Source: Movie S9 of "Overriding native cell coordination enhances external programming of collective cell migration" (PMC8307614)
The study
The authors grow sheets of primary mouse skin keratinocytes in culture, apply a direct-current electric field as an external migration cue (electrotaxis), and vary cell-cell adhesion, mainly through the calcium level of the medium, to ask how adhesion between cells affects the response of the tissue to the field.

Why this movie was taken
It follows one sheet through a whole treatment sequence. The sheet, patterned as a square of about 2 x 2 mm, was cultured in high-calcium medium, treated with 20 µM BAPTA (an extracellular calcium chelator) for 1 h, stimulated at 2 V/cm in low-calcium medium for 8 h, then kept without field in high-calcium medium for 14 h. The field runs along the horizontal axis. Grey is phase contrast; red is ethidium homodimer-1, a dye marking cells with damaged membranes. A red circle indicates when the field is on. One panel, 10 min per frame, clock printed in minutes (0 to 1380). Scale bar 500 µm.

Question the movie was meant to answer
How do the position, shape and integrity of the sheet, and the distribution of damaged cells, change, if at all, across the treatment sequence?

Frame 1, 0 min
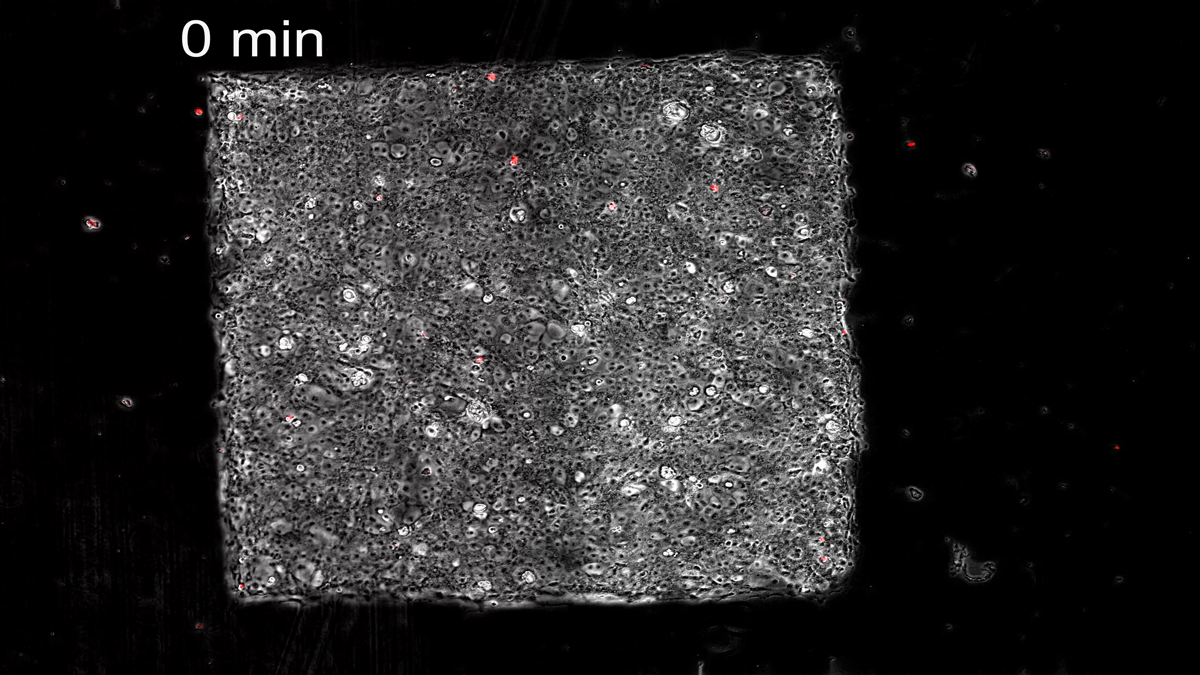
Primary mouse keratinocytes form this sheet, held together by E- and P-cadherin junctions and desmosomes, whose cadherins need extracellular calcium to bind between neighbours. In high calcium, keratinocytes are known to strengthen these junctions, couple them to actin and keratin, and begin to differentiate. That makes a cohesive tissue, but one whose cells cannot easily exchange neighbours. Single keratinocytes generally crawl toward the cathode, so in a sheet the field's command to move competes with the pull of neighbours. The experiment loosens the junctions with BAPTA, drives the cells with a field in low calcium, then restores calcium so that adhesion can rebuild.

The sheet is now cohesive and essentially at rest: cells are packed without gaps, and the border is nearly straight on all four sides. Along the edge in the close-up, cells lie flattened parallel to the border with only short protrusions, suggesting a tensed margin, perhaps an actin cable, rather than active spreading. Scattered large or rounded, bright-rimmed cells are probably differentiating or lying on top of the layer. Ethidium homodimer marks only a few isolated cells, so membranes are largely intact. No field indicator is lit; the clock's 23 h total suggests that the BAPTA hour is just starting, with no junction loss visible yet.

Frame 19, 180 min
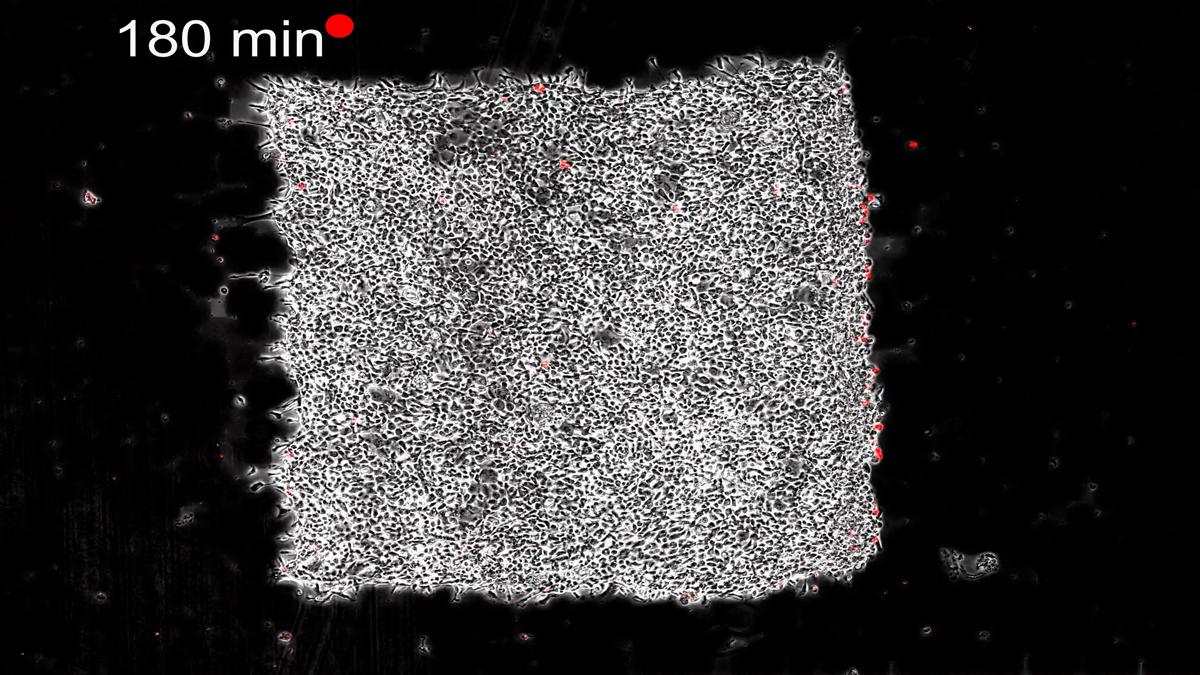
Calcium chelation takes apart the cell-cell junctions, and the field then drives the loosened keratinocytes across the sheet, probably toward the cathode. During the first hour, cells pull in and become individually outlined by phase halos, at the margins before the centre. BAPTA probably reaches cadherins more easily there, and losing neighbour tension lets cells round up and thicken. Darker patches of flatter cells persist, possibly differentiated cells.

The field is on by 60 min, confirming the BAPTA timing. Directed movement soon follows: by 180 min, damaged cells carried in the interior have moved about 200 µm, and the trailing edge has withdrawn nearly as far, leaving flat cells and thin tethers that resist detachment. The leading edge advances much less, so the tissue is shortening along the field.

From about 120–150 min, ethidium-positive cells collect along that front. Edge cells may be poorly motile and crushed by followers, although direct field or chelation damage remains possible; interior membranes stay mostly intact.

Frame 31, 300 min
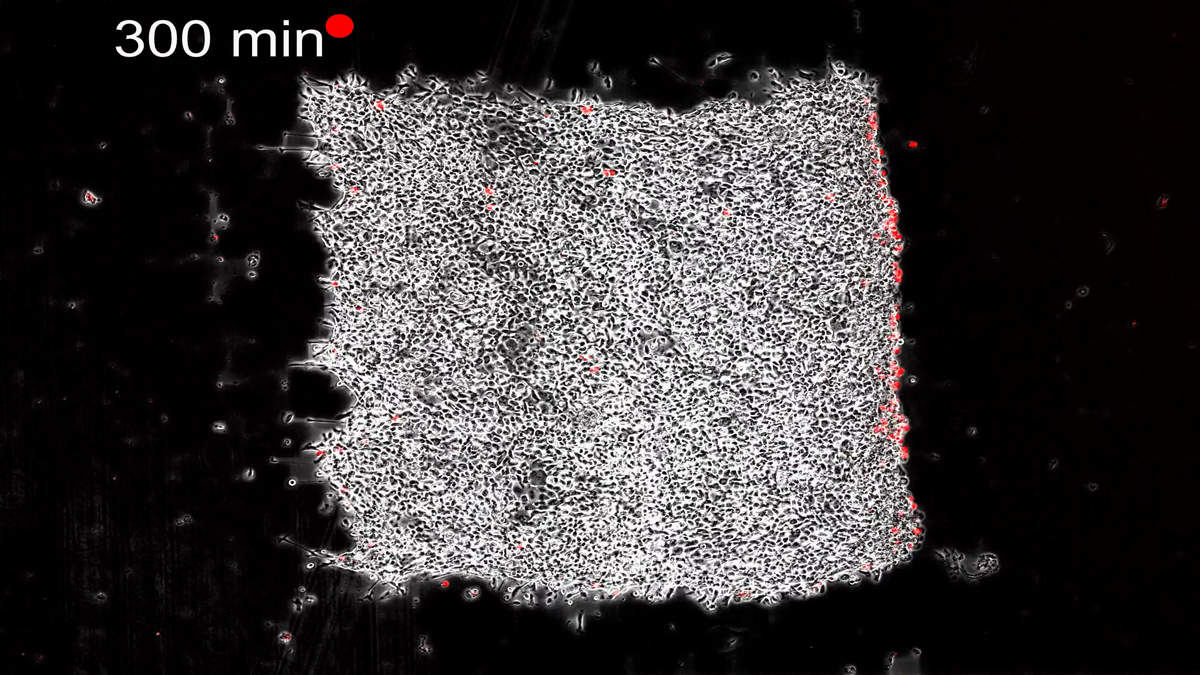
The field keeps steering the loosened keratinocytes, but more slowly than at first, and the front still fails to keep up with the cells behind it. Widely separated damaged cells in the interior serve as tracers: each moves roughly 135–160 µm in two hours, about 1.2–1.3 µm/min, nearly in parallel, whereas the flow had reached about 2 µm/min soon after it began. The shared cue and crowding therefore seem to keep the flow coherent even with weakened junctions. The trailing margin follows at a similar pace, its tethers thinning and leaving flat cells behind, while most of the leading edge advances only about 90 µm. Cells must therefore be compressed or piled up toward the front.

Ethidium-positive cells there thicken from scattered spots to an almost continuous rim, clearest after 240 min, while the interior gains few. General BAPTA or field toxicity would not easily explain such one-sided damage, so it favours a front-specific cause, perhaps crushing of still-adherent edge cells. In the authors' companion movie of a medium-calcium sheet not treated with BAPTA, the front is also damaged about an hour after the field starts, so chelation is not required. Along the flanks, the border roughens and single cells come loose, consistent with weak adhesion.

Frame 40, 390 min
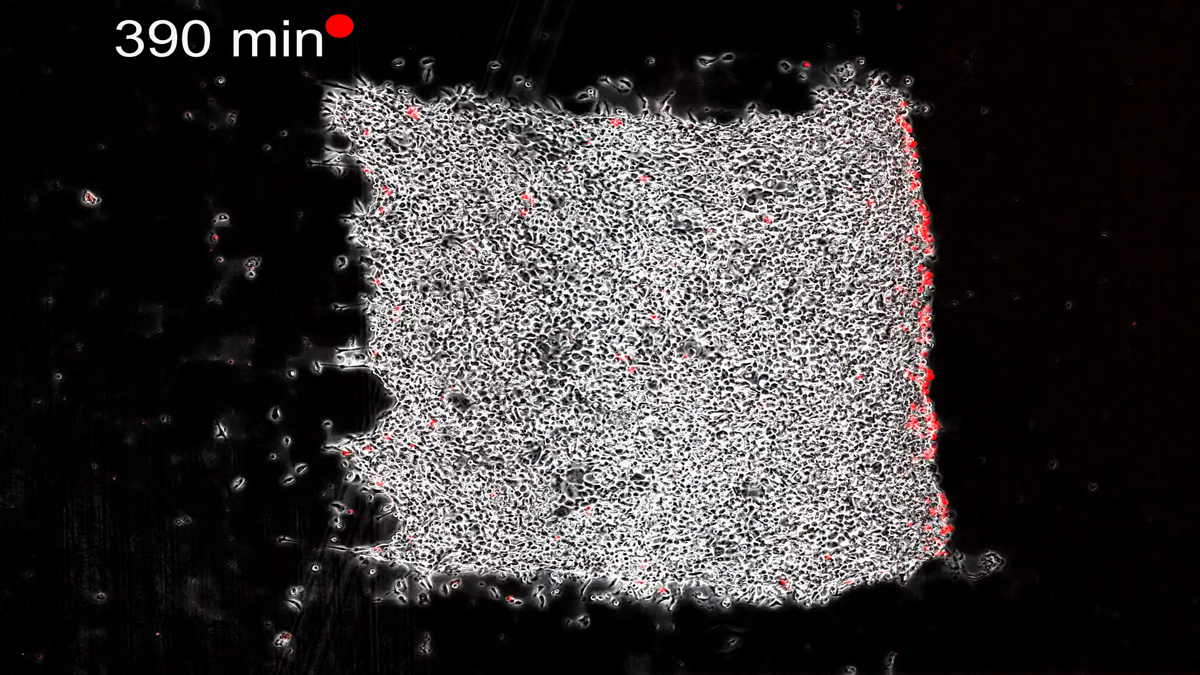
The loosened keratinocytes keep flowing along the field, and the front now nearly keeps pace, although its rim is more heavily damaged. Marked cells in the interior advance about 100–130 µm in 90 min, close to their earlier speed, while the front covers roughly 85–125 µm, as much as it did in the previous 120 min. The sheet therefore still shortens, but only slightly; it is now roughly 10% shorter along the field than at the start.

The ethidium-positive rim becomes denser and nearly continuous but stays only a few cells deep. Its clusters keep their pattern as they move with the front, so damaged cells are pushed or carried forward as a strip instead of being left on the substrate. They probably add little traction, so healthy cells behind likely supply the force. Small, tightly packed cells just behind the rim support crowding, though not crushing specifically. A few more damaged cells also appear through the interior and along the trailing margin, so injury is mainly, but not only, frontal.

At the trailing side, more cells and tethers are left behind, and along the flanks rounded cells separate, consistent with weak junctions.

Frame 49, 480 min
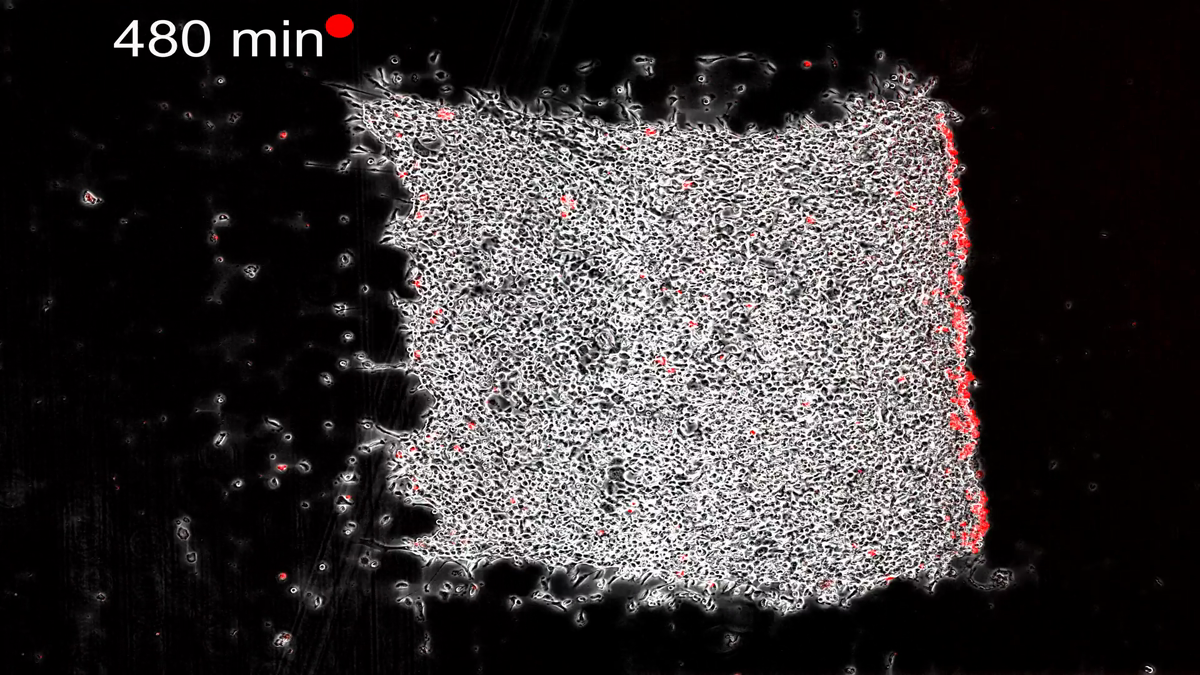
The keratinocyte sheet has shifted from compressing to travelling almost as a unit. Over these 90 min, marked interior cells, the front and most of the trailing margin each advance about 105–145 µm at a fairly steady pace, so the front has stopped lagging and the tissue's length along the field barely changes. Healthy cells behind the rim probably now generate enough collective traction to carry it forward.

The ethidium-positive rim still fills in and deepens slightly, with new damaged cells and faint signal just behind it. Because damage grows without further overall shortening, continuing bulk compression cannot be its only cause; local crowding against the poorly motile rim remains possible.

The weakened junctions keep shedding cells: the trailing margin breaks into deeper notches, and more rounded cells separate along both flanks. Many stranded cells hardly move despite the field, perhaps because they are firmly attached or differentiated. A few become ethidium-positive, and isolated damaged cells also become commoner across the interior. Damage is thus concentrated at the front but not exclusive to it, and prolonged chelation, field exposure or crowding may each contribute away from the rim.

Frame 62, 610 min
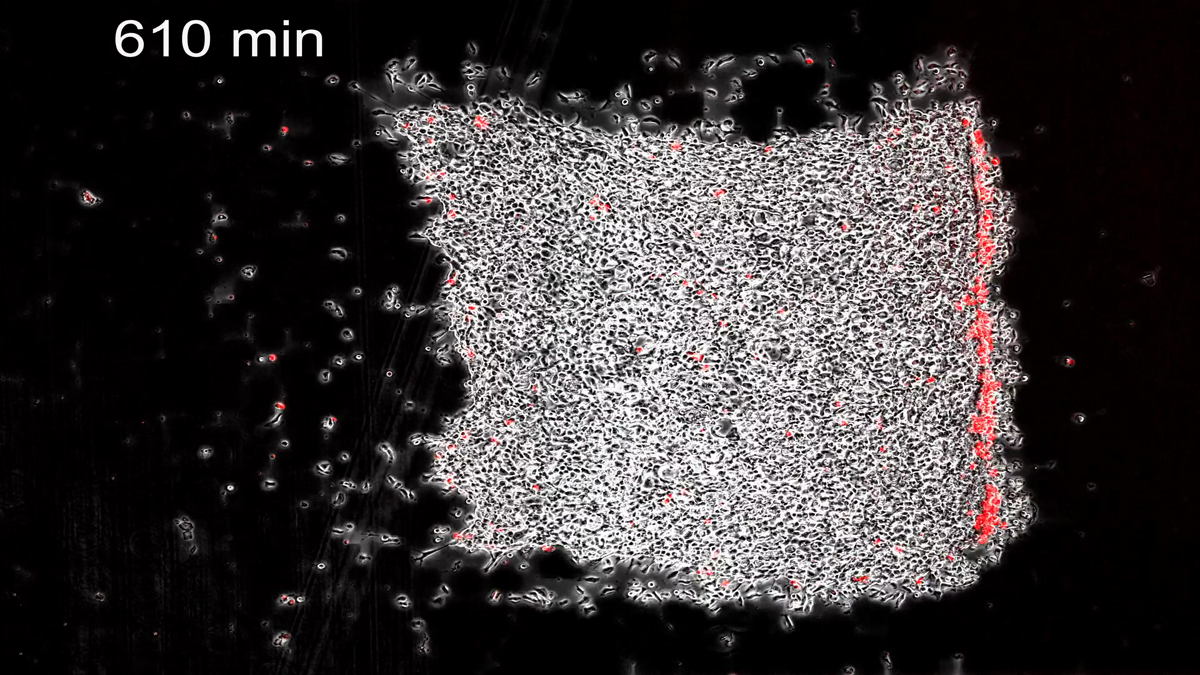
Once the field is off and calcium is back, the keratinocytes stop drifting together and begin ordinary outward spreading. While the field lasts, to about 540 min, marked interior cells and the damaged rim keep advancing. The flow then dies away within about 30 min and has nearly halted by 570 min, so it needed a continuing cue and had little lasting directional memory.

A few unmarked round cells already sit on the outer face of the rim while the field is on. From about 550–570 min, more ethidium-negative cells emerge ahead of the damaged strip and spread, and by 610 min they form an uneven band roughly 50–100 µm deep. They may be survivors from the edge or cells passing under or through the rim; either way, the rim is not a complete barrier. Most of the strip, together with cells just behind it, slips back about 20 µm, as if crowded tissue were relaxing once the drive ends. A sharp boundary forms along the strip's inner side, perhaps reflecting renewed tension. Damage in the strip no longer clearly expands.

Along the flanks, loose cells flatten and extend protrusions, consistent with freer spreading. Interior cells remain individually outlined, so junction rebuilding is plausible but not yet visible.

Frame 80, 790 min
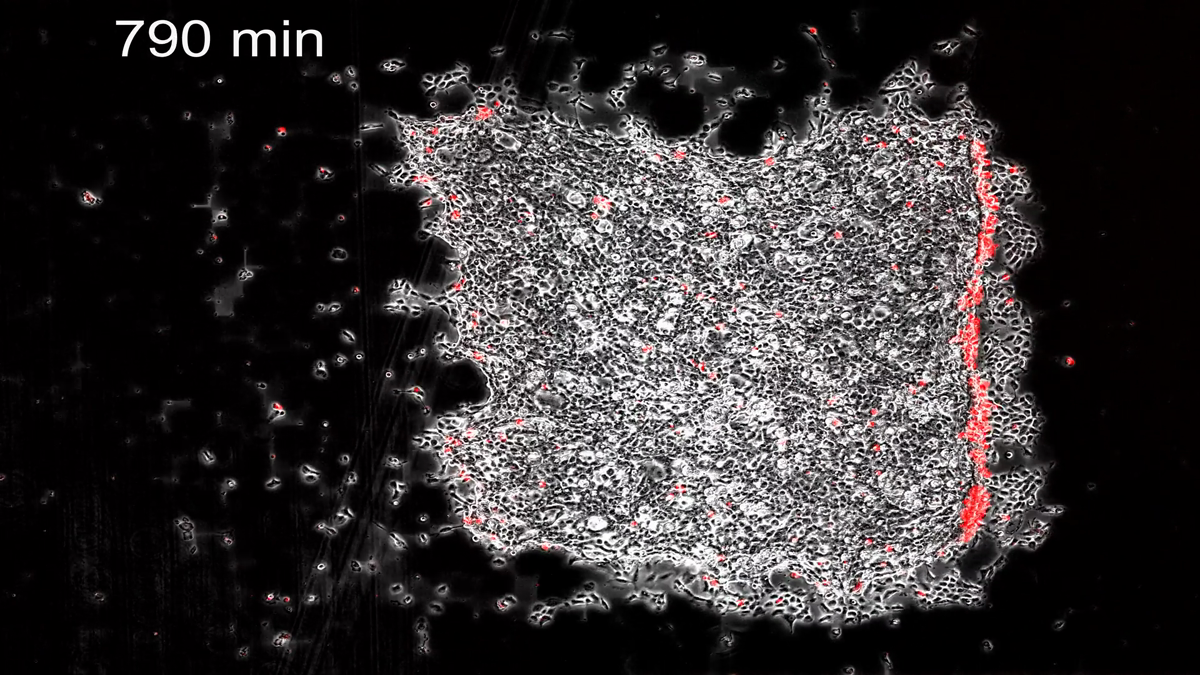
The keratinocytes are now rebuilding adhesion: restored calcium lets cadherins engage again, and the loose crowd becomes a joined epithelium. From about 670–700 min, interior cells lose their strong individual halos, flattening and closing up against neighbours. Large, rounded cells like those at the start reappear, probably differentiating or lying on top of the layer.

Ahead of the damaged strip, separate elongated cells join into cobblestone lobes that advance only about 50 µm in three hours, up to about 80 µm in the furthest lobes. Along the flanks, loose cells similarly gather into connected patches, while most widely separated stranded cells stay single, probably for lack of contacts. Smooth, rounded bays in the borders suggest that tension is again transmitted between cells.

Marked interior cells show little net movement, confirming that directed flow is over. The ethidium-positive strip keeps its width and slips back by about another 20 µm until around 700 min, then begins to creep forward again. Relaxation of the crowded front or pull from recoupling tissue could explain the slip. The strip stops growing, and few new damaged cells appear elsewhere; some interior ones merely become easier to see as the bright halos fade. Injury has therefore largely stopped spreading, but the dead rim is not cleared.

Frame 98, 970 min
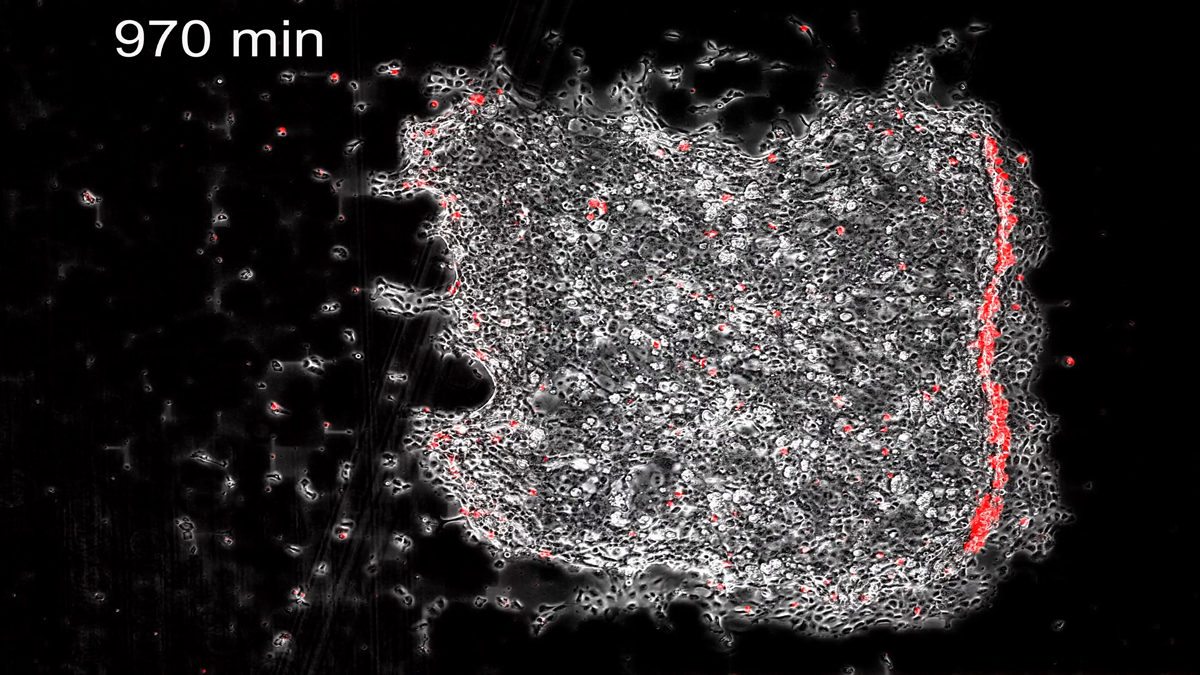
The keratinocyte sheet is re-knitting as an epithelium and relaxing outward. Interior cells lose more of their halos, so darker areas of flat, closely joined cells grow, with large rounded cells standing out more clearly above or among them. That fits cadherin junctions maturing in restored calcium, perhaps with early stratification or extrusion of crowded cells.

The spreading looks pressure- or edge-driven, not steered. Marked cells deep in the sheet barely move, while cells just behind the damaged strip and the strip itself shift forward about 40-70 µm, and cell fingers on the opposite side extend the other way. The strip's earlier backward slip has therefore reversed. Its clusters keep their order, so dead cells are passively carried within tissue that has probably recoupled around them. The living band ahead closes its gaps and advances slightly less than the strip.

Concave bays on the trailing side stay open with smooth rims, suggesting tension along the edge. Ethidium-positive cells scarcely increase, and the strip is still not cleared.

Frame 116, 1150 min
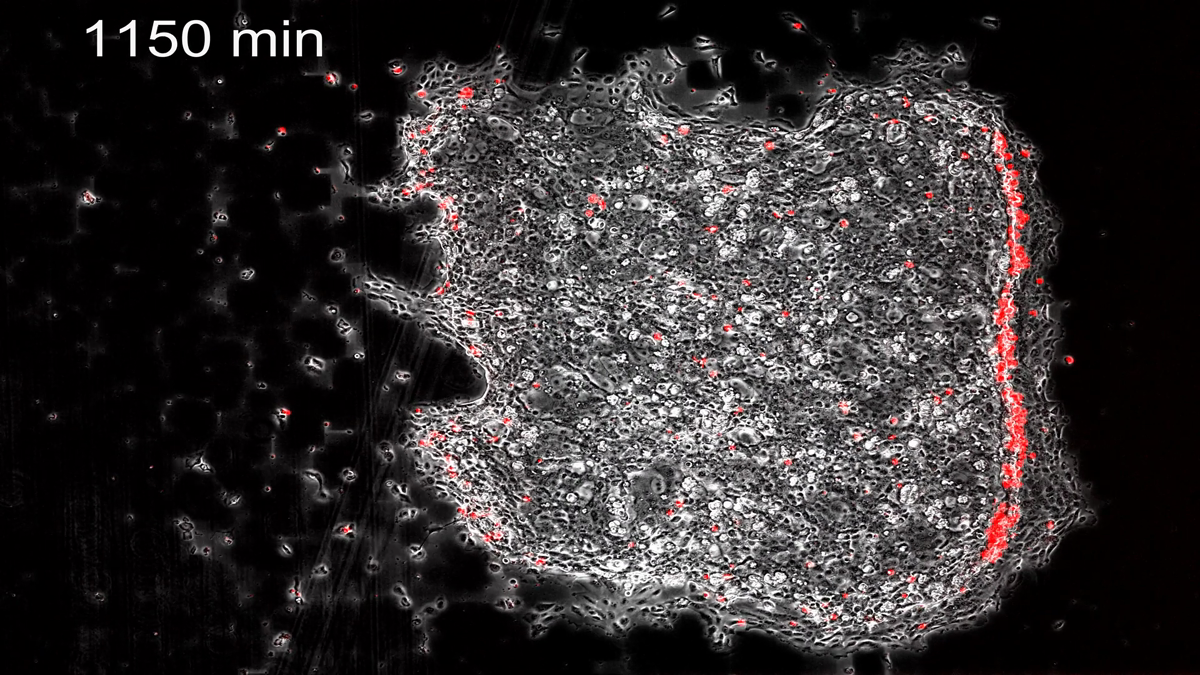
The keratinocyte sheet keeps expanding slowly in all directions as an adhesive epithelium, as expected without a field. Marked cells deep in the sheet barely move, whereas those near the flanks shift outward by about 15–40 µm on one side and 50–80 µm on the other, and the trailing-side finger extends back toward the stranded cells. Release of crowding and crawling by border cells could both drive this.

At the former front, the ethidium-positive strip moves forward another 25–80 µm with its clusters in order. The living band ahead advances similarly or less in the middle but forms a broader lobe near one corner, and cells fill the gap beside the strip's end. Healthy tissue is therefore probably pushing or carrying the dead cells.

A broad bay on one flank becomes shallower, while the trailing bays persist with smooth rims, so closure is uneven. Interior cells form larger flat, closely joined areas, consistent with continued junction maturation. Damaged cells become modestly more numerous along the trailing margin, where ethidium-positive clusters line the concave rim, perhaps from late death of cells injured earlier. The strip is neither shed nor cleared: adhesion recovers better than the injured edges.

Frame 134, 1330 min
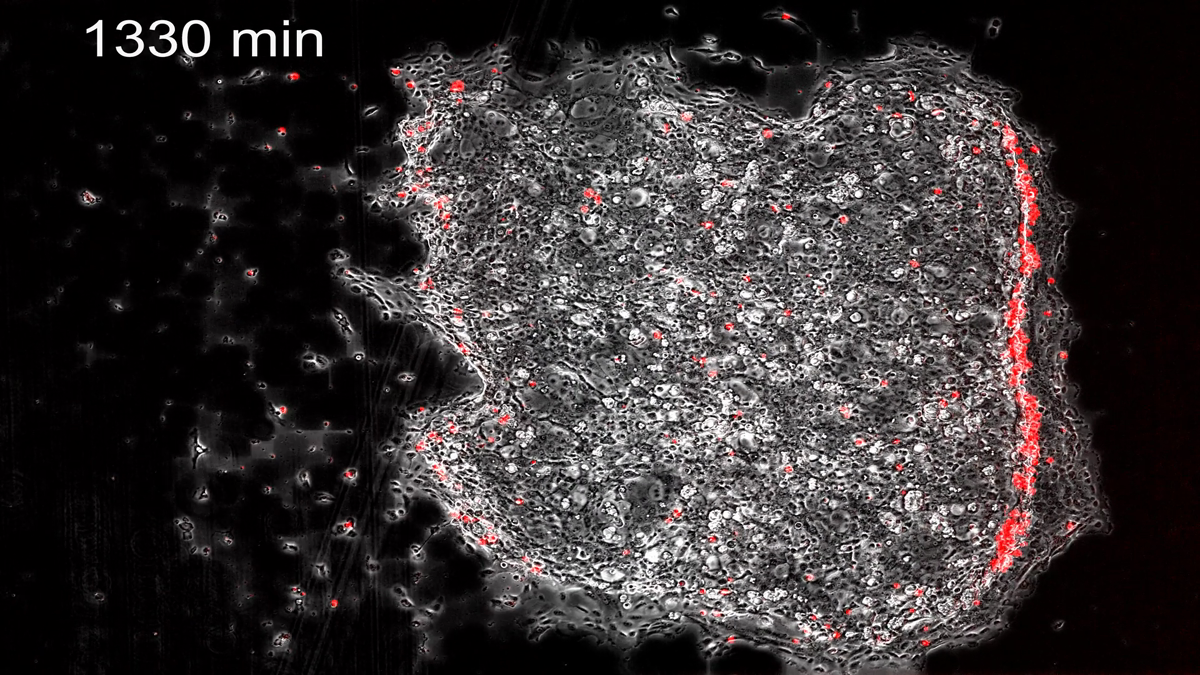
The rejoined keratinocyte sheet continues its slow, unsteered expansion, at much the same pace as before. Marked cells deep inside still barely move, while those near the flanks shift outward by about 25–40 µm on one side and 50–70 µm on the other. On the trailing side, the finger lengthens by roughly 70–80 µm among the stranded cells, which remain mostly in place.

Healthy cells narrow the broad bay on one flank, whereas the deep point of the main trailing bay hardly moves. Edge tension or a poorly adhesive substrate could resist its closure.

At the former front, the damaged strip advances another 25–55 µm with its clusters still in order, and the corner lobe ahead extends at least as far. Living cells also reach and surround a dead cell that had lain alone ahead of them. This again suggests tissue moving around dead cells, with little clearance. The strip looks thinner in places, perhaps through stretching or slow loss, but ethidium signal does not spread. Restored calcium has thus re-formed a cohesive, displaced sheet without repairing the injured strip.

